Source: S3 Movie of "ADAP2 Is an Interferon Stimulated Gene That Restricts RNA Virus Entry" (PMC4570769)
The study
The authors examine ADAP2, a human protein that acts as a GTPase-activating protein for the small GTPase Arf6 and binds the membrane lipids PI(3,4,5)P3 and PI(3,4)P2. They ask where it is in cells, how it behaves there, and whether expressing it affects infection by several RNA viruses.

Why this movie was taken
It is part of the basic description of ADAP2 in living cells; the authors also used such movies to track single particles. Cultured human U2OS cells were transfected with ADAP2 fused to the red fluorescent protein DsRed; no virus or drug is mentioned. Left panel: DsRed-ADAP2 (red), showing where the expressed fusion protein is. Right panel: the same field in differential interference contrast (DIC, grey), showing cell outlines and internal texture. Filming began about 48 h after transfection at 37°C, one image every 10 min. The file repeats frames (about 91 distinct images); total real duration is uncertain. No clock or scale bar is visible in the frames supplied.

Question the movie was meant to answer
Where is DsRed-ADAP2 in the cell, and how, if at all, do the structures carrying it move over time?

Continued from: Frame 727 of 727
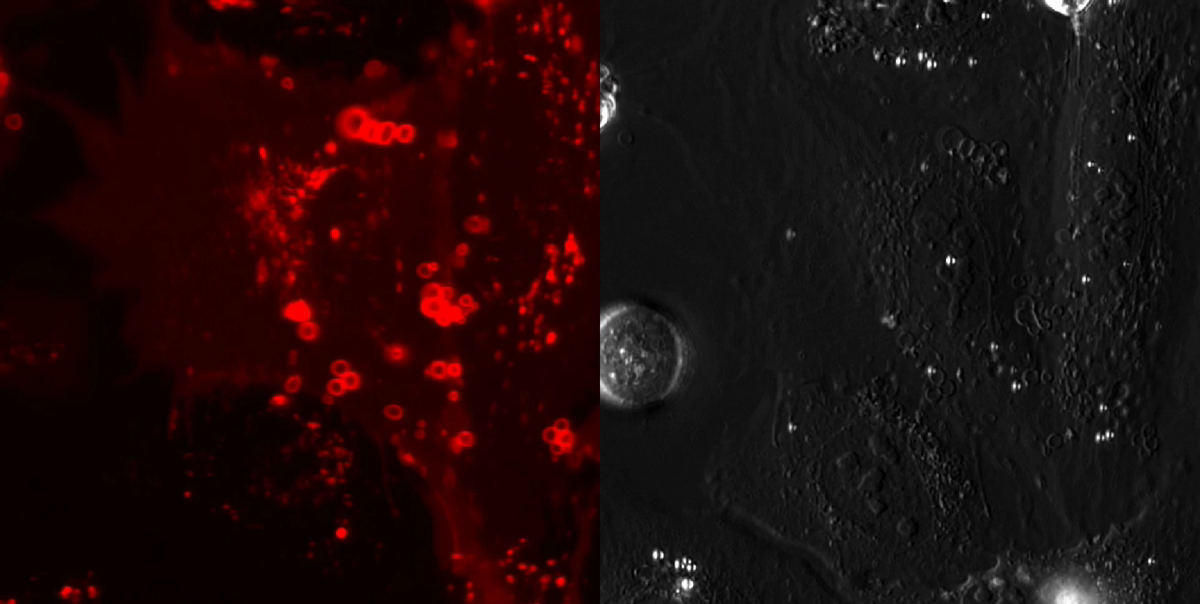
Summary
ADAP2 can switch off Arf6 and bind phosphoinositides, so it could act where membrane enters and is sorted. The file holds 23 distinct images, each repeated for about 33 frames; at 10 min per image it spans about 3.7 h.

At the start, DsRed-ADAP2 coats large vesicles between the nucleus and the border, marks scattered small puncta, and gives a faint, probably cytosolic pool. By frame 151 (about 40 min), rings have changed neighbours and puncta have reshuffled beyond tracking. From frame 211 (about 1 h), some vesicles lose their coat while staying visible in DIC. By frame 331 (about 1.7 h), rings touch in chains with separate rims. From frame 421 (about 2 h), bodies leave a marginal fold, and one moves inward from frame 563. At frame 511 (about 2.5 h), a large coated vesicle stands out in the middle cluster; by frame 727 a tight group of rings occupies that region. The nucleus meanwhile moves by nearly half its length.

The large vesicles could be macropinosomes, but endosomes swollen by overexpression remain possible.

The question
The movie answers the location clearly and the movement partly. DsRed-ADAP2 outlines vesicle membranes, with dark lumens and many DIC matches (frames 1, 151, 511), and marks small puncta. Large vesicles are long-lived and slow: several can be followed through all 23 images, typically shifting less than one ring diameter per image. Two lower-border rings end about a third closer to the nucleus; another circles it at similar distance. Part of this is the nucleus and cell interior moving, not the stage. The body from the fold halves its distance to the nucleus (511–727). Puncta rearrange at every genuine step, so 10-minute sampling hides their tracks. Formation at the margin (723–727), fusion and microtubule transport are suggested, not shown. GFP-ADAP2 makes similar rings in companion movies, so the coat is not a DsRed artefact; overexpression remains a concern.

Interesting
1. ADAP2 coats can come off intact vesicles. One rim falls to near background in a single step (181–211) and another fades over several (241–331), while DIC still shows a vesicle; ADAP2-poor vesicles then lie near the nucleus. This could be maturation, with lipid turnover releasing ADAP2. I am fairly sure of the first case, less of later identities. PI(3,4)P2, PI(3,4,5)P3 and Rab5/Rab7 reporters imaged every few seconds would test it.

2. Other rings stay coated for the whole movie, and form strings whose members leave and rejoin with separate rims (331–727). In other cells PI(3,4,5)P3 falls within minutes of macropinosome closure (PMC2726762), so that lipid alone is unlikely to hold ADAP2 unless it is replenished or overexpression stalls maturation. I am confident of the persistence, unsure of its cause. A lipid-binding mutant, a GAP-dead mutant and a monomeric tag would separate binding, stalling and stickiness.

3. The puncta become perinuclear mainly because the nucleus moves alongside them: their field barely shifts, though it narrows somewhat and sometimes forms arcs (331–727). Microtubules are plausible tracks, since ADAP2 also binds β-tubulin (PMC3527619). My confidence is moderate. Imaging every second with labelled microtubules, with and without nocodazole, would test it.

